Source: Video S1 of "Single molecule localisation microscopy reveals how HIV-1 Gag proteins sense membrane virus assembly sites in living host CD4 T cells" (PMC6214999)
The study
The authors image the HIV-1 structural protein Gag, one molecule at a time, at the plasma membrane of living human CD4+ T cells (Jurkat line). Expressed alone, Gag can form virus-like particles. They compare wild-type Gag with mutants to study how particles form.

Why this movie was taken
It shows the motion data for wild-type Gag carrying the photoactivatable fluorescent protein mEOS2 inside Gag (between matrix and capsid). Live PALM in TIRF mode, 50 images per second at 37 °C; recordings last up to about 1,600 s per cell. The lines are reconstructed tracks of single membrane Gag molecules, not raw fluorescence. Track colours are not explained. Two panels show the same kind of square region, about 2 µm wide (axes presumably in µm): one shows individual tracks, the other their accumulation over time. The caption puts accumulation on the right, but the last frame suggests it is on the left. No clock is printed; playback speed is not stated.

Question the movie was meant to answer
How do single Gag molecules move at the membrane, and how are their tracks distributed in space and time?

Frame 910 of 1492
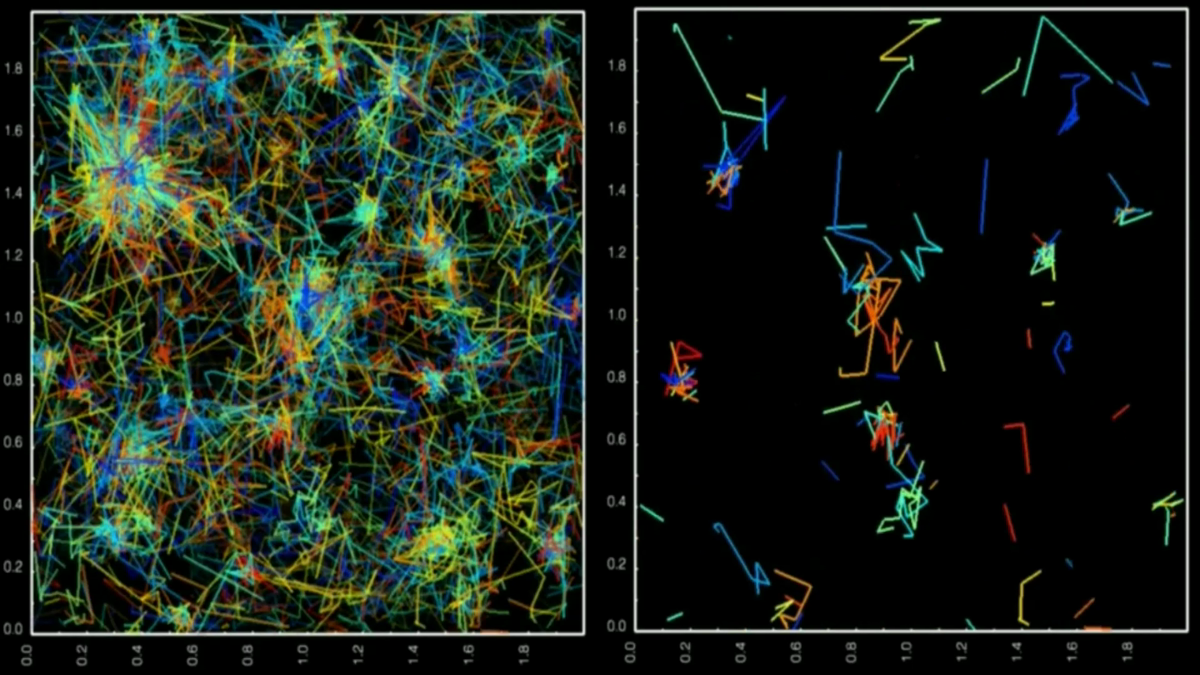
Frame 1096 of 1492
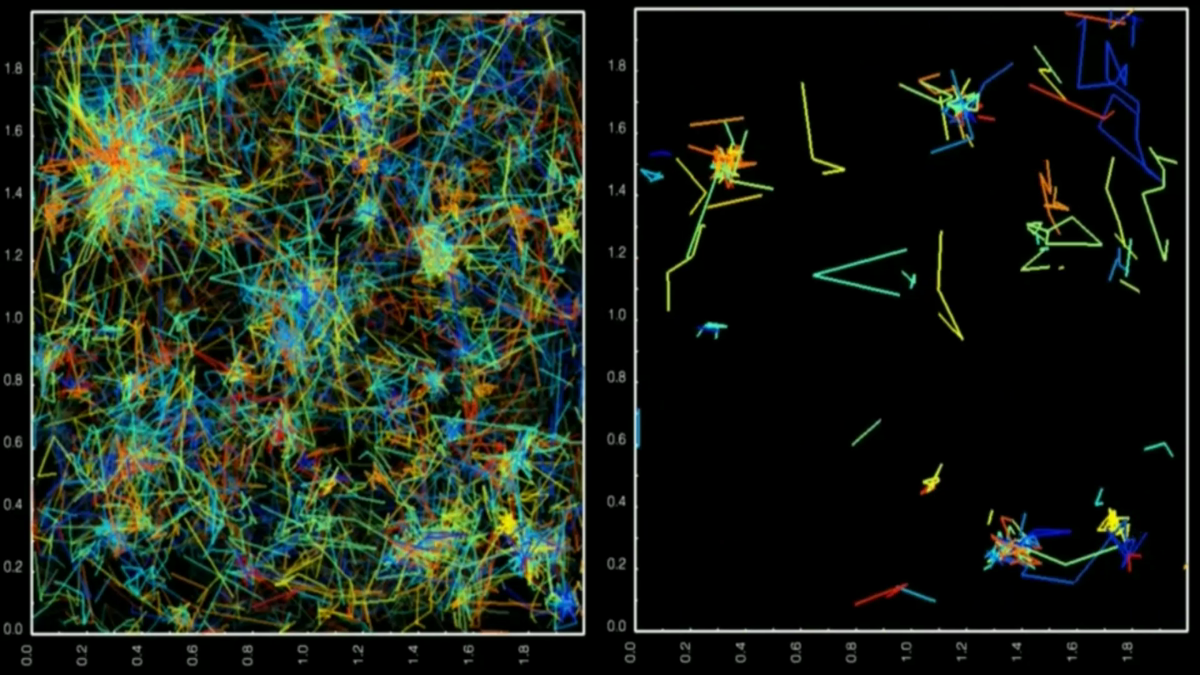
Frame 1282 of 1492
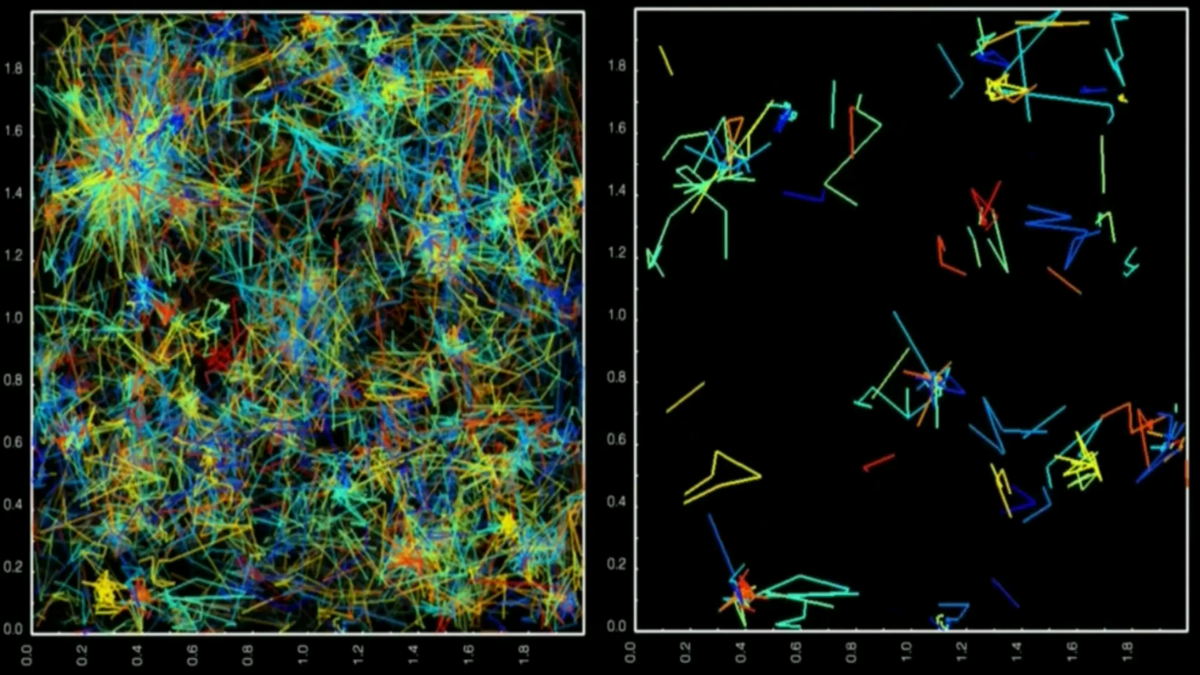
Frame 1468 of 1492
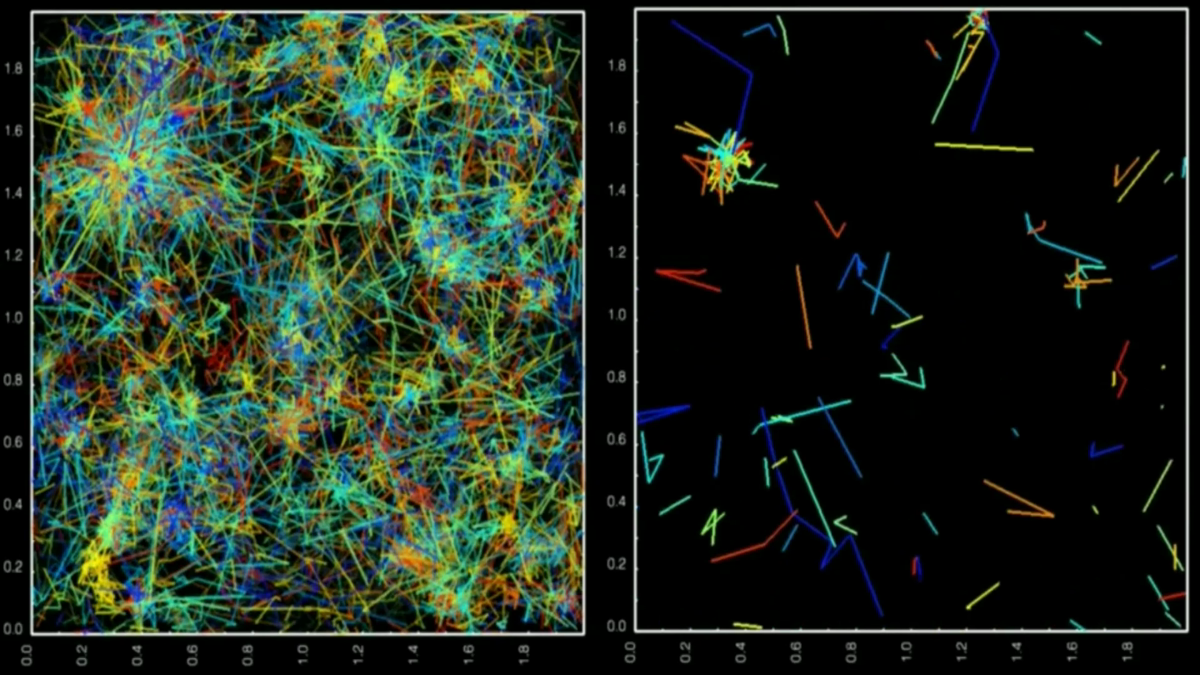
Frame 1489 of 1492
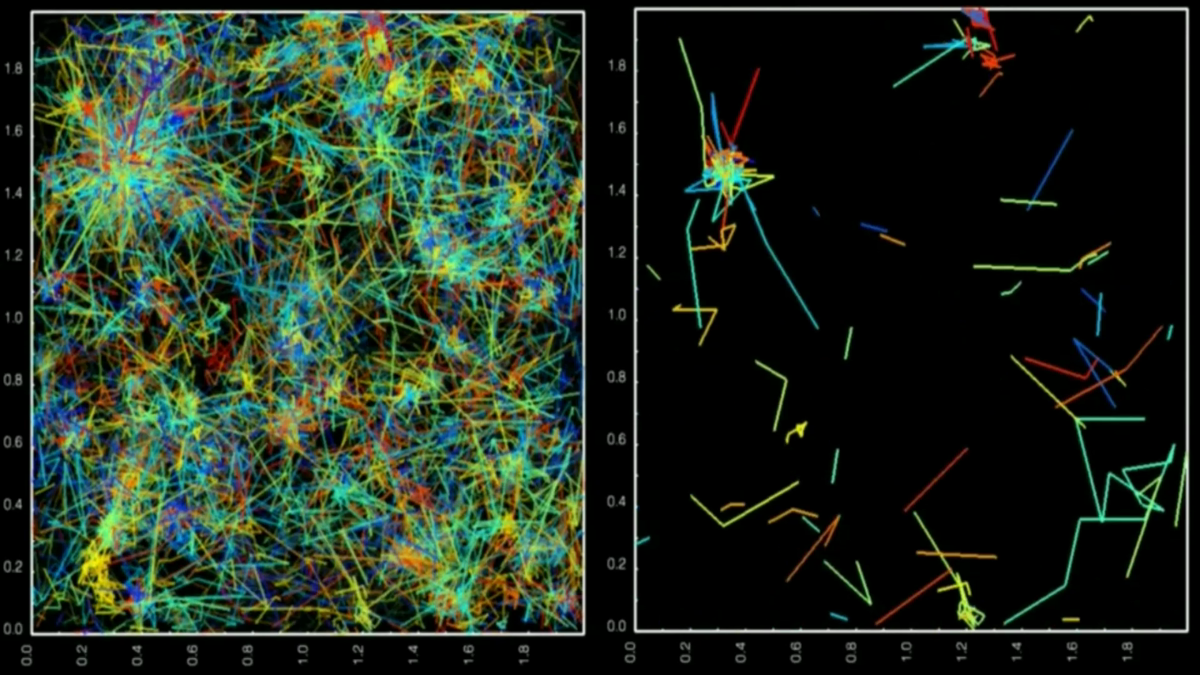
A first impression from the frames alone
A long-lived Gag trap thins out, then refills at nearly the same point. In the frames, the core is loose or nearly empty at 1282, 1318 and 1361. Tracks return at 1403 and form a compact focus again by 1446-1489, within about 0.1 µm of the old place. Mobile tracks continue elsewhere, so a global loss of activation or focus is unlikely. A finished particle would be expected to leave or stay closed to new Gag. Inference: a persistent lattice may recruit in pulses, or one assembly is lost and another starts at the same platform. mEOS2 blinking of residents is the main rival.

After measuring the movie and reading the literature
Gag cluster quiets by half, then brightens again
At one HIV Gag cluster on one living T cell, fresh tracks fell to about half for roughly 100 seconds and then returned at the same point, but the cause is untested: the cluster may have left and regrown, or stayed while its visible molecules became scarce.

What cannot be settled comes first. Whether this Gag cluster left and regrew, or stayed while its visible molecules became scarce, needs fixed-cell dark times, a continuous Gag label, a release marker and raw localisations. None was available.

What is seen is one event, at 1 of 1 durable trap in one cell. The upper-left trap is busy from about frame 630. At frames 1290-1390, roughly 100 s if the movie spans 1,600 s, new track paint in its 0.1 µm core falls to 48% of its active mean, then reaches about 1.5 times that mean over the last 49 frames. The rest of the field stays active. The returning focus lies about 25 nm from the old centroid, within the resolution. A block bootstrap gives about 1% for so low a mean, but the window was chosen after viewing.

Several measurements weaken the first reader's account. The core is never empty: it stays about four times richer than its surroundings. Over 100 frames the refill averages 133, below an earlier maximum of 157. Video S2's mesh at the same site levels off without a clear rebound. The paper's density at what appears to be this site falls from about 17,000 to 5,000 per square µm and turns up only to about 6,000. A 240 s window would blunt a short refill, so these records do not conflict with it, but they do not show a second full assembly.

In the unreleased delta-p6 movie, 2 of 2 clusters fall and rise, one from about 67 mesh cells to 25-29 and back. Fall and recovery at a fixed point therefore need not mean release. That control is imperfect: its dips last longer, occur roughly together, and rest on mesh cells rather than counts.

I lean to a persistent cluster with a varying supply of visible molecules (about 45%). Against it, the loss was local, fitted trapping energy fell and diffusivity rose, and Fig. S4 shows a dispersed WT cluster at 1440 s. Release with renewed capture is about 25%, pulsed recruitment 15%, chance 15%.

The source plots the decline and small upturn, treats the decline as release while allowing for bleaching, and does not discuss the return. The nearest opened paper, PMC2766258, saw multiple particles from one site once in several hundred events. What is left as new is a single, truncated example of unknown cause.

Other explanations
A. Release, then residual or renewed capture at the same platform (about 25%). For: Fig. 3d density falls from about 17,000 to 5,000 per square µm, energy down, diffusivity up, slight upturn last; the authors call the S2 fall release. Against: enrichment never reached baseline; no release marker; multiple particles from one site were seen once in several hundred events.
B. One persistent lattice recruiting in pulses (about 15%). For: same position, earlier lull. Against: work cited in PMC2766258 found no Gag exchange during the plateau. Arrivals and reactivated residents are not separable here.
C. Chance clustering of bursts (about 15%). P about 0.01 against the site's own active phase, but the site and window were chosen after viewing, and the refill is within the earlier range at 100 frames.
D. Field-wide loss of activation or focus, drift, repeated frames: not supported in S1. Far paint stable, position held, no repeats among sampled frames, drift correction stated. Local axial motion untested.
E. Blinking of one molecule: unlikely alone. mEOS3.2, a relative, had a median off-time of 3 frames in vitro; mEOS2-Gag was not measured.

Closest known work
Nearest opened: PMC2766258 (passages): live HIV Gag assembly in HeLa; three phases with a fluctuating plateau; multiple particles from one site once in several hundred events; cites no Gag exchange in the plateau. Same: possible reuse of one site. Left as new: one sparse PALM example of halving and return within about 25 nm in a T cell, cause unknown.
PMC6080951 (passages): Gag accumulation ends before ESCRT-III; about 20% of traces have repeated ESCRT/VPS4 waves, scission only after the last. Differs: ESCRT, not Gag, returns.
PMC7536177 (passages): blinking of PALM proteins gives apparent clustering. Differs: mEOS3.2 in vitro.
PMC5495570 (not opened, abstract): PIP2 depletion strips Gag lattices; restoring it re-forms sites. Differs: imposed.
PMC7551432 (not opened, abstract): ESCRT stuttering on one virion.
PMC10889351 (not opened, abstract): RNA and Gag clustering by PALM.

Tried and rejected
Lit coverage as an amount: saturates near 1, replaced by new paint. Hue-separated track counts: crowded cores plateau at 3-6 per step, same direction (2.0 at 1321-1380, 5.3 at 1441-1489). First mesh-dot counters picked up cell edges; replaced by a stricter filter. The bootstrap for the rise used a 190 threshold on 100-frame means, but 191 is a 49-frame mean, so that P value is not used. My earlier 60% for persistence is lowered to 45% because the delta-p6 control is not matched in length or locality. Field-wide dimming, drift and repeated frames were checked and not supported in S1.

